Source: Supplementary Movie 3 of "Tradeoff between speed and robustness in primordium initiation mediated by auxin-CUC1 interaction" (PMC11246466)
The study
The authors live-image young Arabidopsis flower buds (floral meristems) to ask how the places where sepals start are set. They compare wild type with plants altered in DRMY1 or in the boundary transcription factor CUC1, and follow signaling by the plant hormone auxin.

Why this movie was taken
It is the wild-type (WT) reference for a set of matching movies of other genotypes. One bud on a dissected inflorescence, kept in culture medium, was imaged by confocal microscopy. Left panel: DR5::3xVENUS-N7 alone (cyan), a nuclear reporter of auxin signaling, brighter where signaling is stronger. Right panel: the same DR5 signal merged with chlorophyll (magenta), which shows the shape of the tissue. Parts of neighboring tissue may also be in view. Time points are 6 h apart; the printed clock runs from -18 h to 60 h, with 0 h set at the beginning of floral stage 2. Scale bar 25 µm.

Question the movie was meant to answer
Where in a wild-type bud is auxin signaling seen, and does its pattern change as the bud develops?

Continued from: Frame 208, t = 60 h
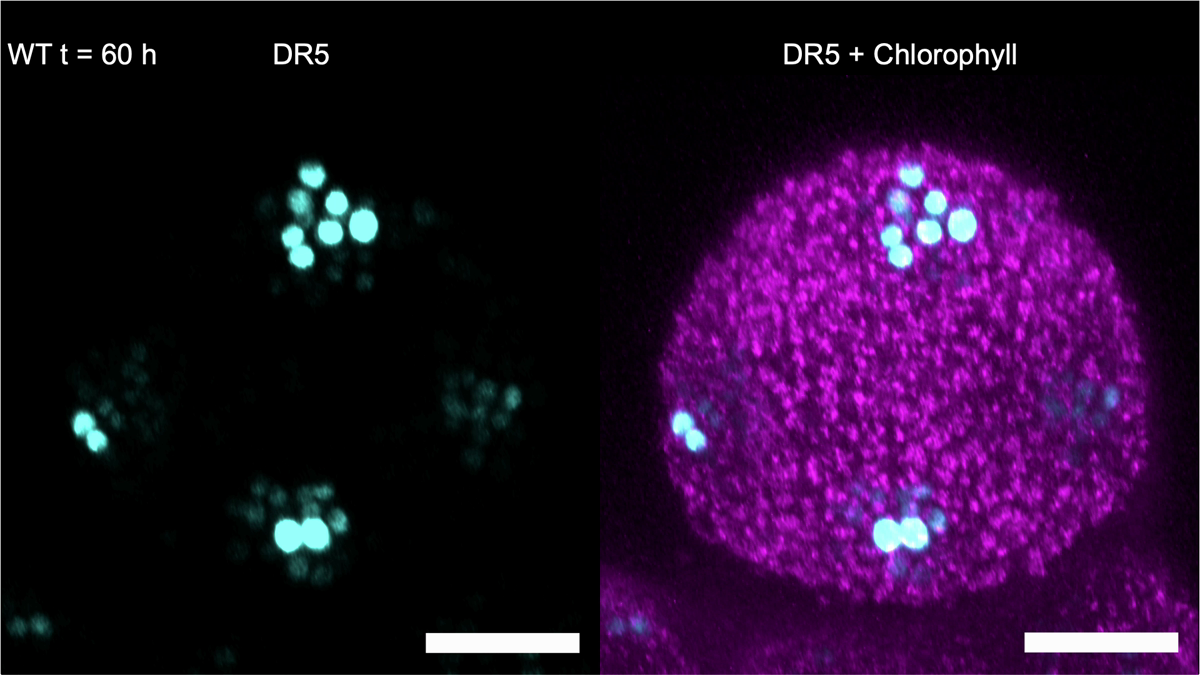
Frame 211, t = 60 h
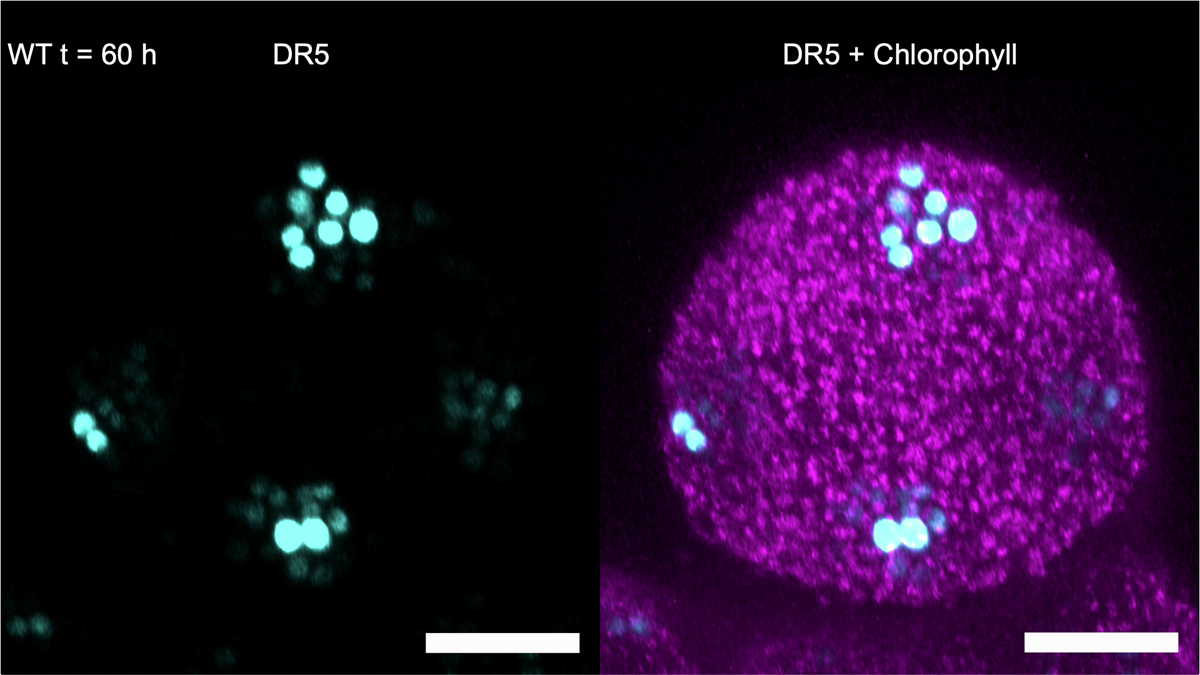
The bud has not advanced: the clock still reads 60 h, and the same nuclei in all four foci carry the same DR5 levels, so this is the final time point held on screen. The match adds no evidence that the auxin maxima are stable. That evidence comes from the earlier time points: the four sites kept their positions from 36 to 60 h, while response within them kept shifting between cells and stayed unequal, with the larger lateral site weakest.

For this one wild-type bud, auxin response began at two lateral sites and a pair of tip cells, then added an outer and an inner site. It narrowed to a few cells in the smaller lateral and inner sites but gained cells in the outer one. Auxin transport probably places the sites, but neither PIN nor CUC1 is imaged here. Which cells respond most within a site may owe more to cell-intrinsic noise in DR5 expression, which persists to the end of stage 2 in dual-reporter buds (PMC12092670). Because no discrete sepal bulge is clear by 60 h, this movie alone cannot show that each focus becomes a sepal.

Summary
The young flower bud appears to set up sepal positions by restricting auxin response, reported by DR5, to small groups of cells at its periphery. PIN transport probably concentrates the auxin, and CUC1 normally restrains growth between organs, but neither is imaged here. At -18 h the smooth bud already responds in two lateral clusters and a pair of tip cells. By 0 h weak responders around the clusters have faded, partly perhaps through lower detection, and by 12 h a groove marks the bud's inner side. A separate outer focus starts with one nucleus at 18 h and is strong by 24 h. An inner focus follows, from one nucleus at 30 h to at least six by 36 h, completing a cross. From 36 to 60 h these four sites hold position as the bud widens, while the strongest response shifts among cells, partly through apparent divisions, and the tip pair fades. No discrete sepal bulge is clear by 60 h.

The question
In this wild-type bud, auxin signaling is seen at discrete peripheral sites, and its pattern does change. It runs from two lateral clusters plus a tip pair (-18 to 12 h), through an added outer focus (18 to 24 h), to four sites once the inner focus appears (30 to 36 h). These then persist, but unequally: the outer focus gains strong cells, the inner and smaller lateral ones narrow to bright pairs, and the larger lateral one weakens (48 and 60 h). The movie answers where and when clearly for one bud, within 6 h sampling and the lag of VENUS. Published wild-type buds likewise show two lateral maxima first, then outer and inner ones (PMC12092670). It answers only partly whether these sites place sepals: they match expected positions, but sepal outgrowth is not visible, and this movie tests neither causation nor bud-to-bud consistency.

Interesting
1. The tip pair responds from -18 h, then fades as a separate outer focus arises closer to the bud centre. It may mark a cryptic bract, a suppressed leaf beneath the flower. An auxin-perception reporter does peak in the cryptic bract early in stage 1 (PMC12092670), yet a founder-cell marker study suggested that bract initiation is independent of DR5 response (PMC4071828). I am fairly sure the pair is separate from the sepal site, less so of its identity. Lineage tracing with a bract marker, or imaging bract-forming mutants, would test this.

2. The lateral sites swap rank: the larger cluster is stronger at 12 h, but by 48 to 60 h it is weak while the other keeps a bright marginal pair. Sepals may tolerate unequal auxin response, DR5 noise may exaggerate the difference, or tilt may hide signal. I am unsure. Three-dimensional quantification with a constitutive nuclear marker, followed to sepal outgrowth, would tell.

3. Neighbouring cells in one focus differ greatly, and apparent daughters of strong cells often stay bright. Much of the difference could be cell-intrinsic noise in DR5 expression (PMC12092670), and saturated nuclei hide any dimming after division. Averaging over each site may still give a reliable position. Membrane-marked tracking with two DR5 reporters and a fast auxin sensor would separate noise, inheritance and new response.

